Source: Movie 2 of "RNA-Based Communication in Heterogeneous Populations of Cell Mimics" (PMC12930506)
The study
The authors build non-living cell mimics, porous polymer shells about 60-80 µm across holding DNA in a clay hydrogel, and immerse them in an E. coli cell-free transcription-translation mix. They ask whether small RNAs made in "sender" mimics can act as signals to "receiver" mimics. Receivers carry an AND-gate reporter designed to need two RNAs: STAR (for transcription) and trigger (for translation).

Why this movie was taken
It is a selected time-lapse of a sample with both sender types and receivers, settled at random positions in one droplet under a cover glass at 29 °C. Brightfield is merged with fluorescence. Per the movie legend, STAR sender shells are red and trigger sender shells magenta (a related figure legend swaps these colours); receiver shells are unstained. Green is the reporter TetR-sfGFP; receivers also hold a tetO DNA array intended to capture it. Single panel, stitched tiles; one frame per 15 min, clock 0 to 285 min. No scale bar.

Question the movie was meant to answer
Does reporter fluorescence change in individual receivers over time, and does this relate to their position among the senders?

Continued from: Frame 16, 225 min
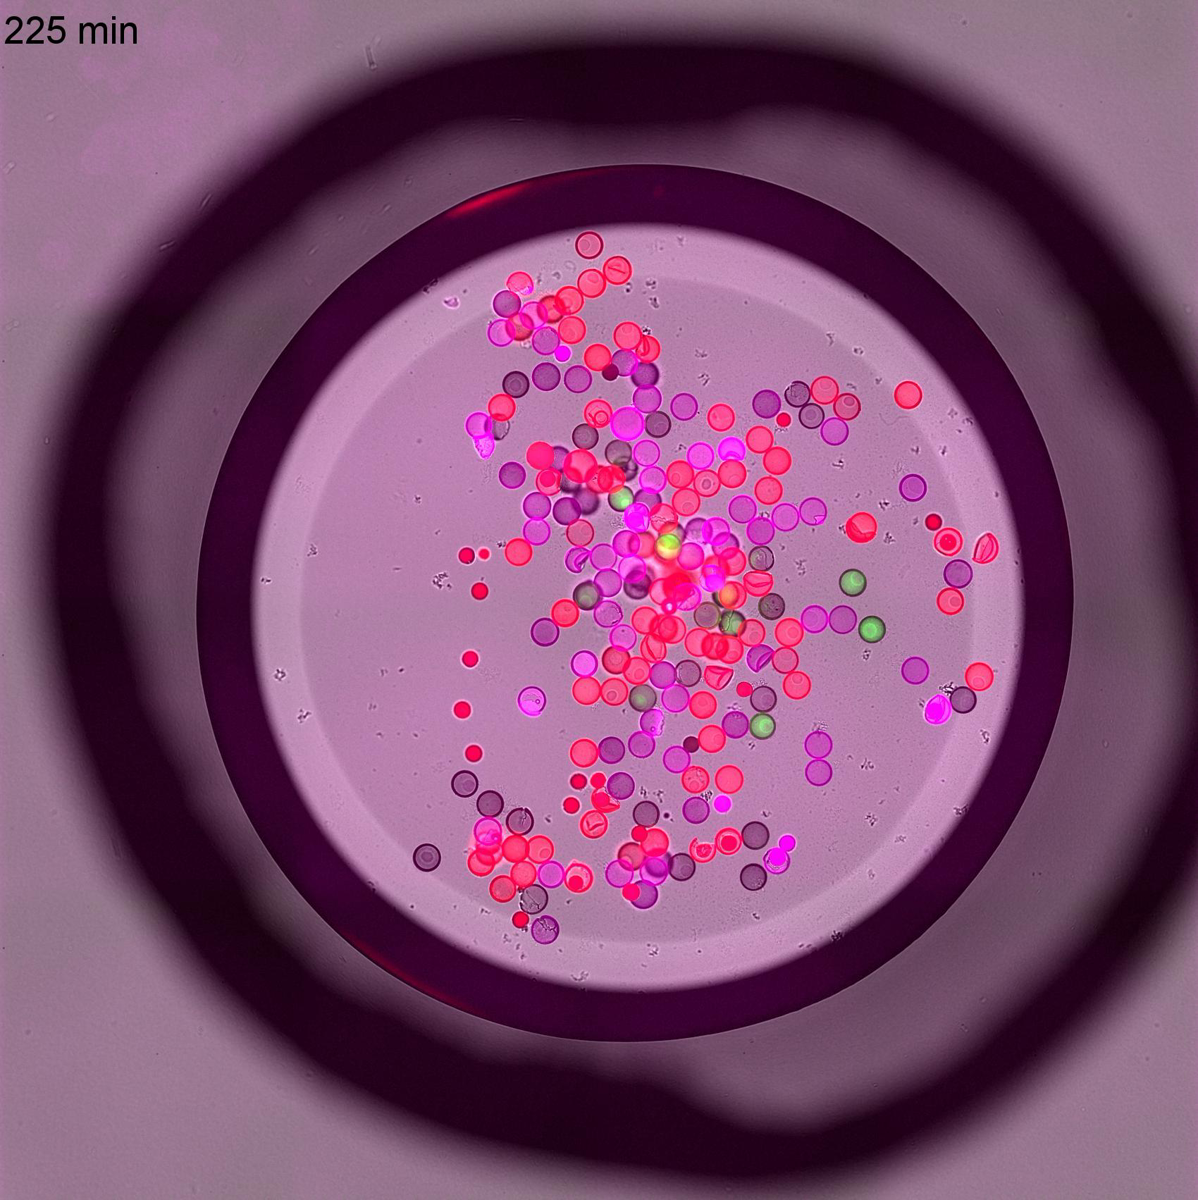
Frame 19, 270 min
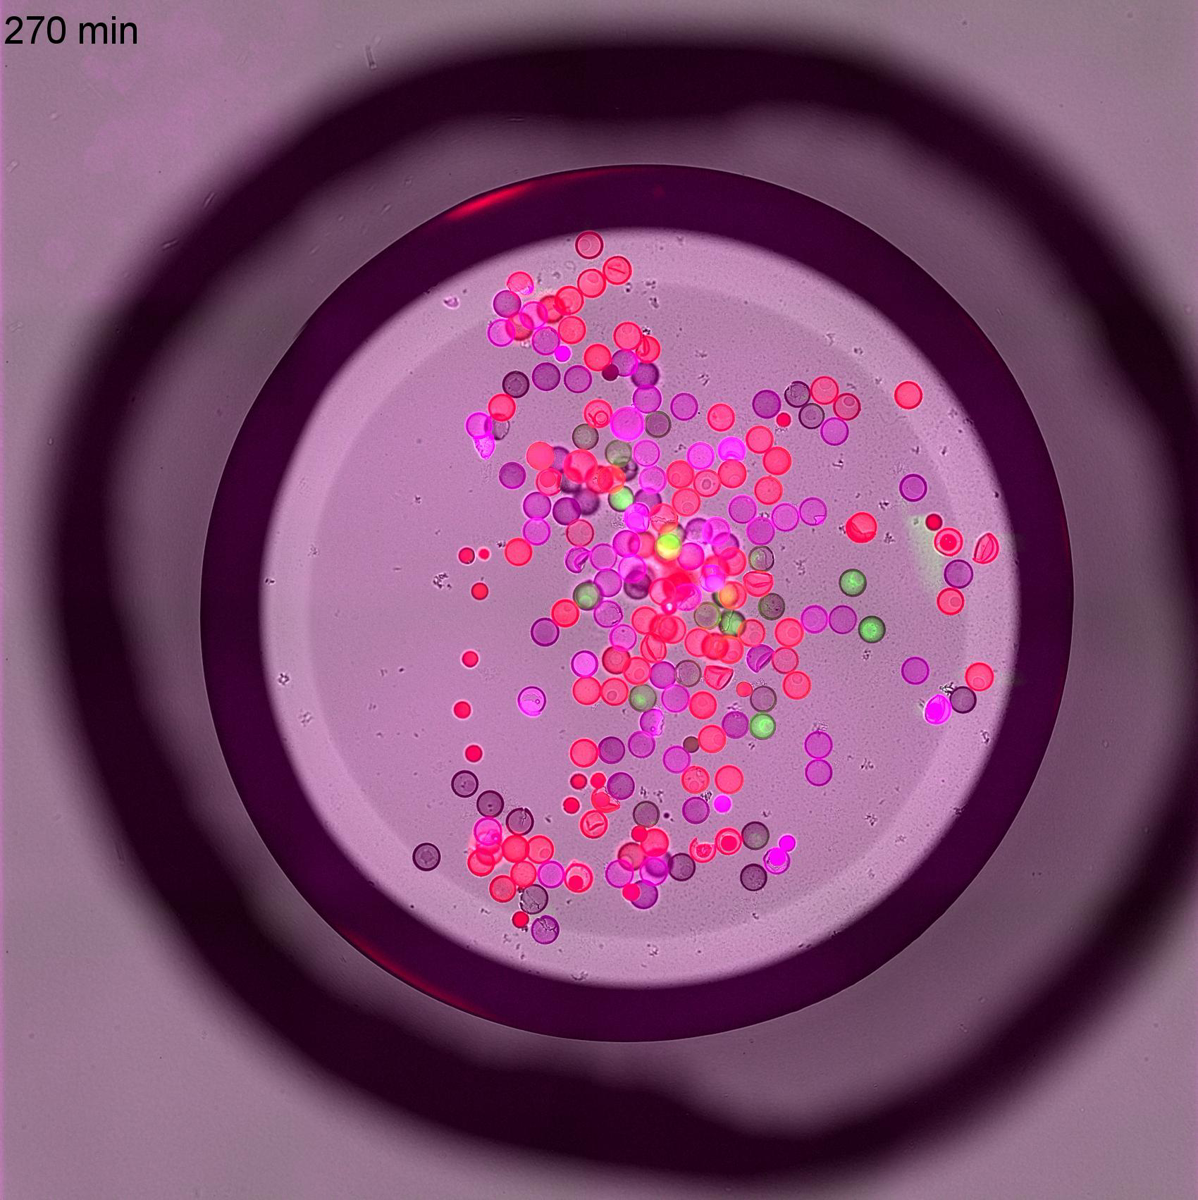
The crowd's receivers speed up while the isolated pair levels off. The receiver at the crowd's left edge, rising slowly since about 90 min, makes the largest gain of TetR-sfGFP and is now bright, and those on the right edge, in the lower crowd and in the upper crowd also climb. The early receivers just below the crowd and at the pile's upper-left edge gain more than in the previous 45 min. Only the isolated right-hand pair has nearly stopped. A tiring shared extract cannot easily explain that, because other receivers in the same bath still gain; crowded tetO sites or a falling local RNA supply are likelier.

The crowd's acceleration is not a change of exposure, since the pair and the dark groups do not follow it. Denser sender surroundings may still be delivering RNA, or reporter made nearby may be spreading and being captured. Shell rims in the crowd, including some sender shells that should make no reporter, also gain a slight tint, which probably marks escaped TetR-sfGFP, though scattered light could add to it. One receiver at the lower-right margin turns weakly on, while those at the lower-left margin remain dark and the upper-right cluster shows no clear output. Position therefore biases the outcome without fixing it. A diffuse glow near the droplet's right side matches no shell, so I would not count it as reporter output.

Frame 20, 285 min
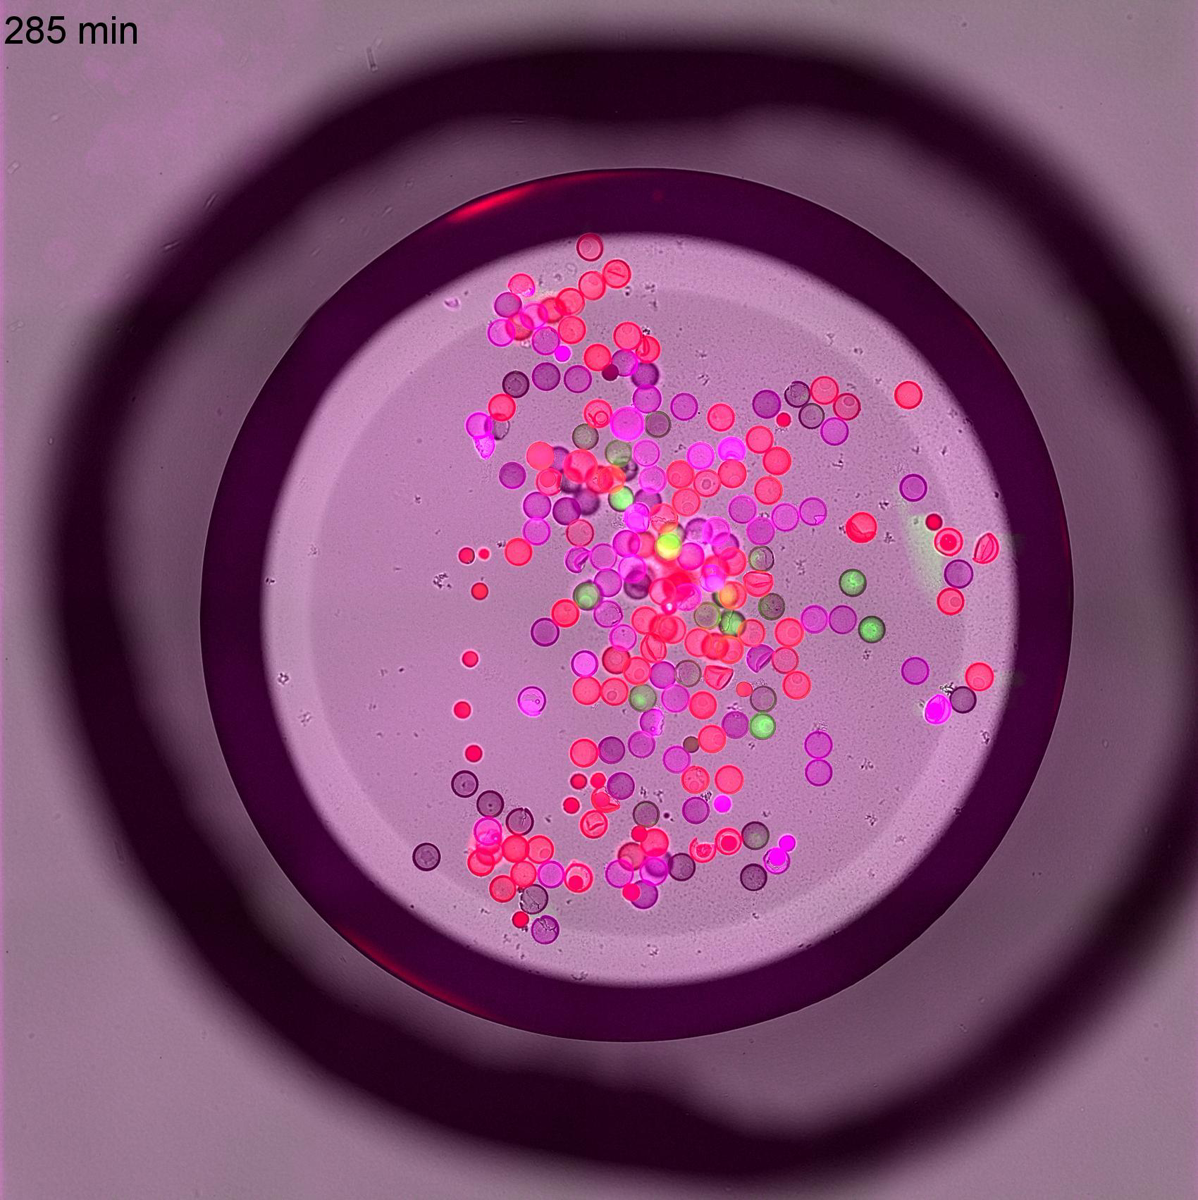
Slower receivers are still accumulating TetR-sfGFP at the end, so the system has not reached a plateau. Those at the crowd's left and right edges, in its lower and upper parts and at the lower-right margin all brighten again over these 15 min, at close to their recent pace. The receivers just below the crowd and at the pile's upper-left edge gain a little, and the isolated pair is flat. The central-pile receiver is too bright in the merge for its level to be judged. Translation or capture of reporter is therefore probably continuing in the crowd. The isolated pair still shows no halo, so its stable protein is probably staying bound to tetO DNA. In the upper-right cluster a first trace of signal may be appearing, too weak and too late to confirm.

Across the movie, then, individual receivers do change, mostly after 60-90 min and at different rates, with a late gain concentrated in the crowd. Most positives lie in or near the mixed sender crowd, while the lower-left group stays dark and the upper-right group nearly so despite nearby senders. Position seems to bias the response, with receiver quality probably adding scatter. Without single-sender controls here, this movie cannot itself prove AND logic.

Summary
Sender mimics should transcribe STAR or trigger RNA and release it through their porous shells into a shared transcription-translation extract. In a receiver, STAR should let transcription pass a terminator and trigger should open the mRNA to ribosomes, yielding TetR-sfGFP that the tetO array holds in place. Neither RNA is labelled, so only this final output is seen.

Receivers stayed dark to about 45 min, probably while RNA and protein built up. The first signal arose in the densest sender pile, possibly as a trace at 45 min and plain by 75-90. By 135-180 min, output was rising in an isolated pair on the right, at the pile's upper-left edge, just below the crowd and, more slowly, at the crowd's left and right edges. From about 210 min the crowd's receivers sped up and dark ones in its upper part came on, while the isolated pair levelled off. Slow receivers were still rising at 285 min, so the shared extract was probably not exhausted. The isolated pair showed no halo, as tetO capture predicts, but late tints on shell rims within the crowd suggest that some reporter escaped there.

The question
Individual receivers do change: all look dark at 0 min. Of 30 receivers followed, three were clearly rising by 90 min, nine by 135-180 and about fifteen at 285. The movie answers that part clearly.

The position part is answered in part. Final signal rises with the number of senders around a receiver, and more tightly when senders are counted within about seven shell widths (roughly 500 µm; rank correlation about 0.76) than within about two (about 0.46). Lower-left receivers stay dark with senders beside them, and the isolated pair outshines many receivers nearer both types. Position therefore biases the response without fixing it. Dense areas also hold more reporter-making receivers, so shared protein could produce part of this trend. Overlapping shells, one selected droplet, a merged display and uncertain sender identities limit the claim. AND logic is untested here; in the paper's companion endpoint plot, receivers with one sender type are mostly much dimmer.

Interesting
1. Adjacent receivers can differ: at 180 min one of two touching receivers at the crowd's right edge is on and the other nearly dark, and at 285 min one of two at the lower-right margin is tinted and the other dark. Differences in DNA load, suggested for earlier mimics (PMC6261949), or permeability could explain this. I am sure of the contrast, unsure of the cause. Staining receiver DNA and adding purified STAR and trigger uniformly would show whether the scatter persists.

2. Receivers may read a pooled crowd signal more than their nearest sender, since wider sender counts predict output better and the upper-right group shows at most a trace at 285 min despite nearby senders of both types. Confidence is moderate, with one droplet. Varying sender number at fixed spacing, and imaging RNA with fluorogenic aptamers, would test it.

3. The bath becomes finely speckled from about 210 min, and the droplet's width shrinks by about 4% over the movie, mostly after 195 min, just as the crowd's receivers speed up. Water loss could concentrate the extract, or magnesium pyrophosphate, which can precipitate during transcription in vitro (PMC10311840), could form. I am fairly sure of both changes but not of any link to expression, and the specks could be condensation or a focus shift. A sealed chamber, added pyrophosphatase and a no-DNA droplet would separate these.

